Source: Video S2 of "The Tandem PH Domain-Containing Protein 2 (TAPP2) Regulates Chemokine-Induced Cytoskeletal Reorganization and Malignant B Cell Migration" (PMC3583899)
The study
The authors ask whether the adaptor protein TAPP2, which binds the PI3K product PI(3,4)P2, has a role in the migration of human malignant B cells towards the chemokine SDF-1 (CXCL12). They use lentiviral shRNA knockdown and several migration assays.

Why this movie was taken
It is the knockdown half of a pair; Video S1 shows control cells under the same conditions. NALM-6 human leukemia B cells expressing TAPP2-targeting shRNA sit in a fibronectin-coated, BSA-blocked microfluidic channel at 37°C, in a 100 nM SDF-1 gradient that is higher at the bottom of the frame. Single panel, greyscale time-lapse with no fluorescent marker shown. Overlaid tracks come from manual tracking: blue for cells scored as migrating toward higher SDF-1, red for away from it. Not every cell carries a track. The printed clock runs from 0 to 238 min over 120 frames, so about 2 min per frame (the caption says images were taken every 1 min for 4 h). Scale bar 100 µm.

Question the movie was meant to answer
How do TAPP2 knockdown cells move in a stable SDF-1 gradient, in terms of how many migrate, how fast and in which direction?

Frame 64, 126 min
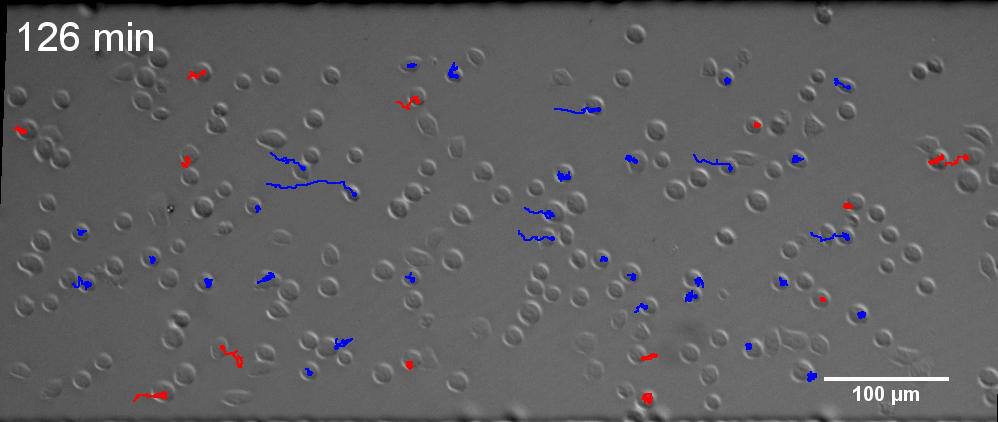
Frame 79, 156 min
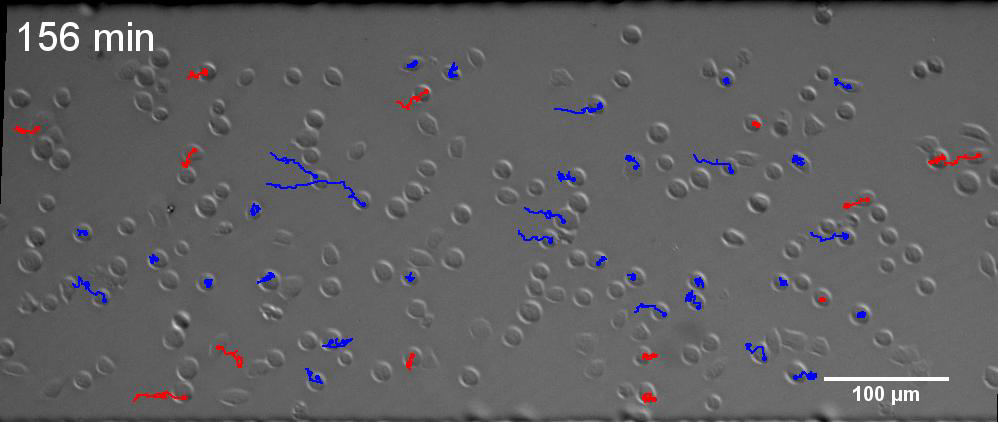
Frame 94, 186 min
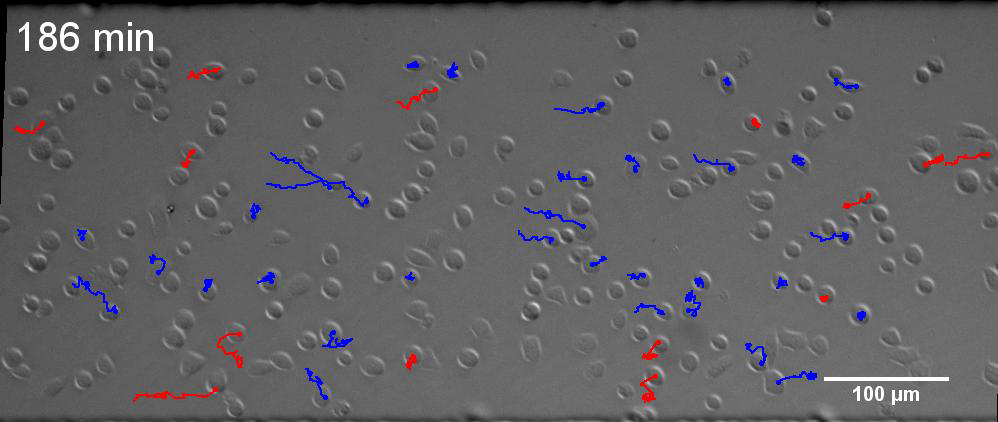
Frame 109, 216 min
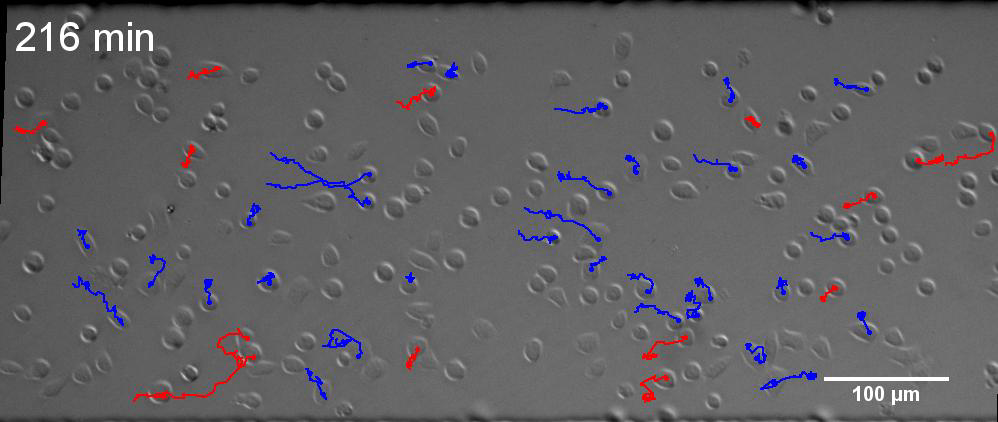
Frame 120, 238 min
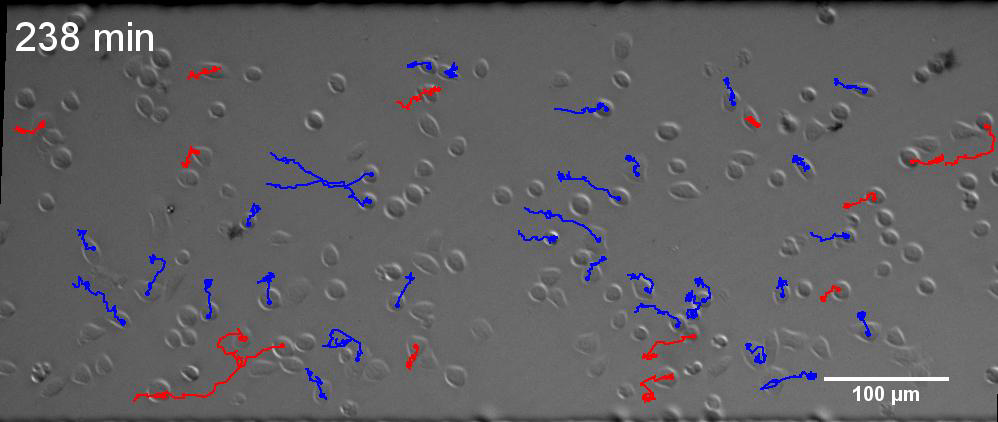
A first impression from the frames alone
Four neighbouring knockdown cells stay still for over two hours, then all start toward SDF-1 within about 50 minutes. Seen: all four stay within about a cell diameter until at least 126 min. One sets off at about 136-142 min, the next at about 150-160 min, and the other two at about 176-190 min. By 238 min each has gained roughly 12-30 µm toward SDF-1. Inference: late recruitment within one patch looks more like release from a block, or a shared local change, than a uniformly low speed. TAPP2 loss could lengthen the delay before polarization or de-adhesion while leaving the ability to crawl and steer. Alternatively the local gradient, conditioned medium or receptor recovery changed late. All four were selected as up-gradient, so the shared direction is partly built in. The shared timing is not.

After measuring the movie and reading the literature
Late-starting leukemia cells, but not one patch
Four neighbouring leukemia cells lacking TAPP2 did set off toward the chemokine only after about two hours, but so did most tracked knockdown cells that got there (20 of 23), in a recording with hidden breaks, and the paper already reports that more knockdown cells had migrated by four hours than by one.

The first reader is right about the four cells. In the lower-left of the knockdown channel, 4 of 4 gain no more than 3 µm toward SDF-1 in the first 126 min, leave for good at about 144, 172, 182 and 198 min, and gain 13-30 µm by the end. One had slid sideways by about a cell diameter early on, and one crosses the threshold at a recording break although it is visibly moving before it.

The local reading is not supported. Late departure is usual among tracked cells: 20 of 23 that gain ground toward SDF-1, and 9 of 11 that go the other way, depart after 126 min. Neighbours are no more alike in start time than chance, and fours drawn at random are often as tightly timed (p=0.18; 0.06 to 0.92 over other settings). This test has little power against a noisy patch, so a weak local effect is not excluded. Motion toward SDF-1 over the patch as a whole does not rise.

A delay rather than a uniformly low speed is partly supported. Tracked cells move more after 126 min (p=0.008; p=0.06 in the last stretch), and independent pixel motion near them goes from 25% to 47% moving. But they were chosen because they migrated, and untracked cells change little (20% to 22-27%). Control cells mostly leave within about an hour, yet 3 of 14 cleanly readable control tracks first leave after 126 min, and the lasting-departure rule finds late starters there too (20 of 63, many heads misread). That TAPP2 loss causes the wait is untested.

The timing itself is unsafe. At clock 122 and 196 min nearly 40% of cells jump in one frame, equal to perhaps 30 and 20 unshown minutes; the control has a similar break. The first precedes the surge and may have disturbed the device, although the four leave 22-76 clock minutes later and the control shows no surge. The second creates apparent starts at 200-204 min. Removing movement across the breaks leaves the late pattern (16 of 18 and 9 of 9).

The source paper already gives the aggregate: 17% of knockdown cells migrated at 1 h and 30% at 4 h, against 55% and 52% in control. It plots no start times in Fig 2. Nothing else opened describes an hours-long start delay. Uninterrupted recording with every cell tracked, a second shRNA and a rescue would be needed. The patch is ordinary; the delay is suggestive only.

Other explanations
1. Recording interruption, about 25% that it contributes most of the change. For: a break at clock 122 min comes just before exits resume, and flow, focus or temperature may have changed. Against: departures spread over 126-236 min; the four leave 22-76 clock min later; the control shows no surge after its break.

2. Outcome selection and threshold effect with unchanged motility, about 15%. For: tracks are chosen by outcome, a 'last time below 6 µm' rule favours late times, it also returns late starts in control (20 of 63), and untracked cells rise weakly (p=0.08). Against: pixel motion near tracked heads roughly doubles (0.25 to 0.47), and first exits show a gap at 48-124 min.

3. Shared local trigger in one patch (gradient, conditioned medium), about 5%. For: proximity, and one of four settings gives p=0.06 for the span of the four; clustering test has low power. Against: late starts occur across the whole field and in both directions; patch movers rise 0.207 to 0.253, no more in proportion than elsewhere (0.149 to 0.179), and mean motion toward SDF-1 in the patch falls, 0.82 to -0.03 px per 10 min.

4. Flow dragging: explains early rightward slides (mean +2.8 µm in the first 20 min), not later cross-channel movement.

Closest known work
PMC3583899 (source, opened): nearest. Same cells and assay; the migrating fraction rises from 1 h to 4 h in knockdown (17 to 30%) but not in control (55 to 52%). Left as new: only single-cell start times and the hidden breaks. PMC8430269 (opened): CXCL12-stimulated human T cells release factors that promote migration of CXCR4-deficient neighbours; bears on the conditioned-medium rival, but T cells and no late start in the passages read. PMC2518103 (opened): about one-minute delay in PIP3 polarization in HL-60 cells, not hours. PMC7231302 (opened): Jurkat chemotaxis; no late-start result in the passages found. PMC9611841, PMC4916421: search hits, not opened.

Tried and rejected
Track-head readers of checks lost heads at crossings; a check used instead, with six call-8 tracks kept. Tracks 5, 23, 26 and a duplicate (6 of 7) dropped; head 38 duplicates 37 (found), so earlier counts of 43 tracks and 12 up-going cells became 42 and 11. Stage drift: frame shifts never exceeded 0.4 px. Ten-minute patch motion first looked like a population rise; with break windows removed and a different match cut-off it is 0.16 to 0.18-0.215, p=0.08, while control falls 0.34 to 0.27-0.29. A step-shuffling null (28 late exits against 7.9 expected) is not relied on because head jitter inflates it.

